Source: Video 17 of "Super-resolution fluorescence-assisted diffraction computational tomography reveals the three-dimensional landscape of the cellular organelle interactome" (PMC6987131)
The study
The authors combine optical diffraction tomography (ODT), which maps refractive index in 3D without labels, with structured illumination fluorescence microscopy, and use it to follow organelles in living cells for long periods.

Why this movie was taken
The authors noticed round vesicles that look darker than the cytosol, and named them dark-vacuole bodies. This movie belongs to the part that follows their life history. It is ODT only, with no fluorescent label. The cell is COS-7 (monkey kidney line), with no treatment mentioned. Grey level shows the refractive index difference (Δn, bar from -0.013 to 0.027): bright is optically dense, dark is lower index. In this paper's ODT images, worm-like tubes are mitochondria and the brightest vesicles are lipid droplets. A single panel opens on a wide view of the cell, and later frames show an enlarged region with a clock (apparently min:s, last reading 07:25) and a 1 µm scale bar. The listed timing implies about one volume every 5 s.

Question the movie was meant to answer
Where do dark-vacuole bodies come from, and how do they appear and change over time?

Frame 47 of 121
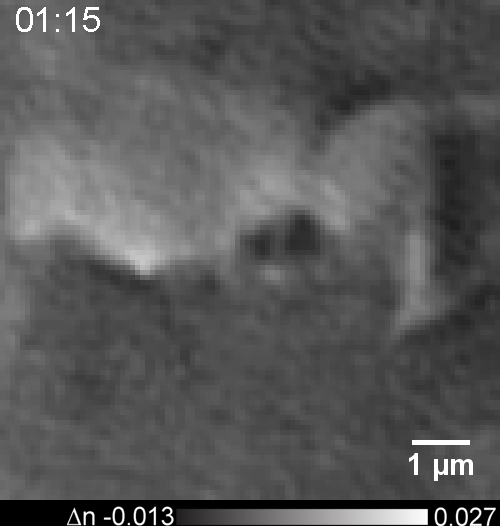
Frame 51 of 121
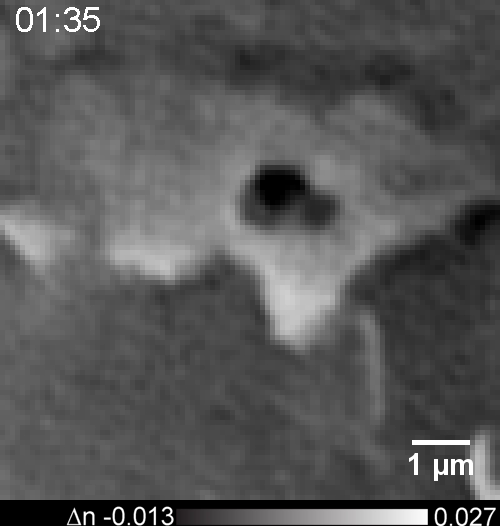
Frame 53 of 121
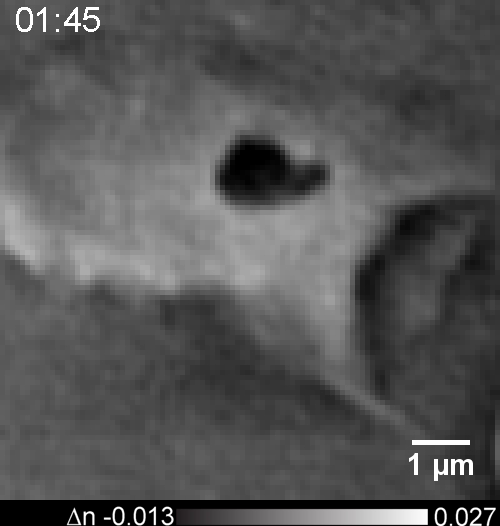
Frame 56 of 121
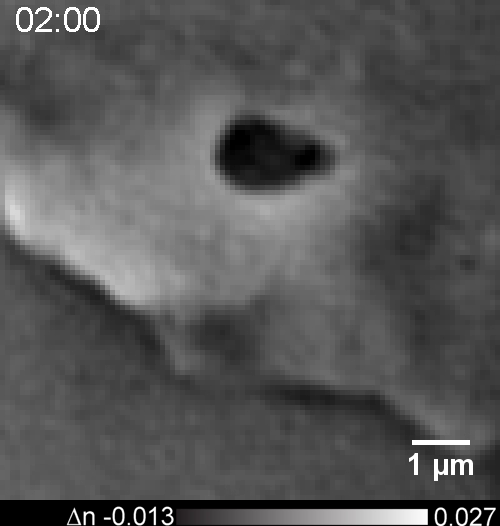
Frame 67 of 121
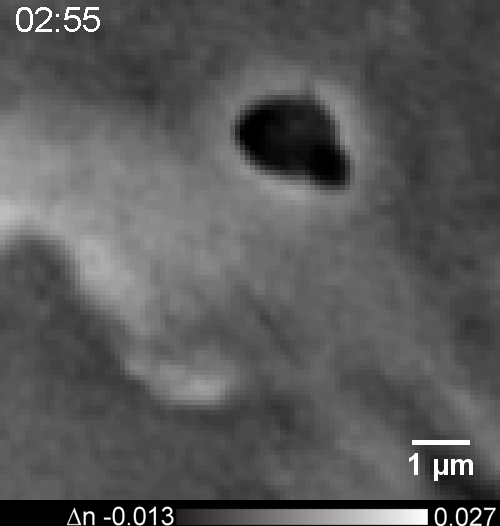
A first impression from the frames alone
Apparent near-tripling of cross-section with no visible membrane donor. Seen: the vacuole's cross-section rises from about 0.7 to 2.0 µm² between 01:30 and 02:35, and no separate vesicle is resolved merging with it. Inference: if it stayed roughly spherical, this needs about 2.9 times the membrane area and almost five times the volume in about a minute. Water entry alone cannot supply that membrane. Candidates are excess membrane held in a flattened or lobed pocket, fusion of vesicles too small to resolve, a neck still open to the surface above or below the plane, or the vacuole moving into the plane. An open neck would also make the later one-step loss easy to explain.

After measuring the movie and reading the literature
Newborn drinking vacuole fills out from two lobes
In the one event filmed, a droplet caught by a folding cell edge grew about 2.7-fold in a single optical slice, but it began as a shallow, two-lobed pocket not shown to be closed, so the movie does not establish a hidden membrane supply.

What could not be tested comes first. This is one vacuole in one plane. Its true surface, its volume and the time it sealed need the 3D stack or a fluid-exchange assay, and neither is available here.

A COS-7 cell edge folds over a droplet and a dark vacuole appears. The first reader saw its outline nearly triple in about a minute and asked where the membrane came from. The growth is there: area at half contrast rises from 0.76 µm² at 01:30 to 2.08 µm² at 02:35, then stays at 1.74-2.07 µm² until the vacuole vanishes after 06:25. A threshold measurement in Video 18 follows small vesicles and detects a two-vesicle fusion.

The premises of the membrane puzzle are weaker. The starting object is not a closed sphere: a small black lobe sits beside a pale lobe, which turns black by 01:50-01:55 and whose waist has filled by about 02:15. One plane cannot say whether that lobe was a second pocket or part of the same one. Nothing marks 01:30 as closure; the dark area grows without a break from the visibly open cup at 01:20. The fold ranges from 2.1 to 5.8 with grey level. Edge sharpness nearly doubles between 01:30 and 01:50, and 57% of the area gain falls in those 20 seconds, as expected of a pocket filling the plane, by deepening or by moving into it. From 01:35 to 02:10 area rises 1.87x but perimeter only 1.16x.

Measurements against my reading: over the whole interval perimeter rises 1.6x and the spun outline needs 2.8x the surface. After the edge is sharp, area still rises 1.38x and spun surface 1.37x. Some surface is therefore added or was hidden outside the plane.

I judge a pocket still forming and rounding, fed by the ruffle surface, most likely (about 62%, inferred). Axial movement is the main rival (about 22%) and a check cannot separate the two. No vesicle delivery is seen.

The source paper calls the event pinocytosis, and Fig. 5b jumps from 01:25 to 06:25. Light-sheet work on macrophages describes colliding ruffles whose macropinosomes become spherical before detaching, and Phafin2 work describes irregular ones that later round up or collapse. What is left as new is one label-free size curve. None of four other movies, in sampled frames, showed a second case.

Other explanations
1. Axial movement of the pocket or vacuole into the plane (about 22% as main cause). For: one plane; broad axial response; edge sharpness nearly doubles exactly during the fastest growth. Against: sharpness is flat after 01:50 while area still rises 1.38x, and area then stays near-constant for almost four minutes as the vacuole crosses the field. A check cannot separate drift from a deepening cup.
2. Coalescence of two separate pockets (about 10%; overlaps with the best reading). For: two dark spots at 01:15 and two lobes to about 02:00; DB fusion is reported. Against: a dim bridge (grey about 40-50) joins the lobes from 01:30; in another cell type newly sealed macropinosomes did not fuse with each other at the irregular stage.
3. Sealed vacuole enlarged by water plus unresolved vesicle delivery (about 5%). For: surface estimates above; no vesicle seen. Against: growth starts before any shown closure.
4. Display or threshold artefact alone (about 1%): alters the fold (2.1-5.8x), but growth is present at every level.
A neck open until 06:25 is untestable: lumen grey drops below the surrounding grey, so darkness does not report fluid exchange.

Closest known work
Nearest: PMC8355319 (opened), lattice light-sheet of macrophages. Same: most macropinosomes form by collisions of adjacent ruffles and 'transitioned into a spherical shape prior to detaching from the plasma membrane'; fusion between neighbours later. Differs: cell type, fluorescence; no area curve in the passages read. Left as new: only a label-free size curve of one such event in COS-7.
PMC8590015 (opened): new macropinosomes irregular and squeezed, later round; about 40% succeed in wild type, others collapse; sealing timed by a pH assay. Same: irregular-to-round, possible loss. Differs: no growth after the cup stage in passages read, and early ones do not fuse with each other.
PMC6987131 (opened, source): same event, called pinocytosis; growth step not described.
PMC7614961 (opened): Dictyostelium cup closure at lip or base.
PMC2966440 (opened): cites tubulation that reduces macropinosome area and volume 3-8 minutes after formation, opposite in sign.
PMC9203271 (abstract only): macropinosome shrinkage.

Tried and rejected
Rounding at constant perimeter as the whole answer: rejected (perimeter 1.6x, spun surface 2.8x). Pure threshold artefact: rejected (growth at every level). Axial change as the whole answer: not supported, since a 1.38x rise follows after the edge is sharp, but it cannot be excluded for the first 20 s. Integrated darkness as volume: unusable, the lumen is clipped at black (up to 31% of pixels). Lumen darkness as a sealing clock: rejected, the lumen becomes darker than its surroundings and the axial response is incomplete. Other peripheral examples: none in sampled frames of four movies.

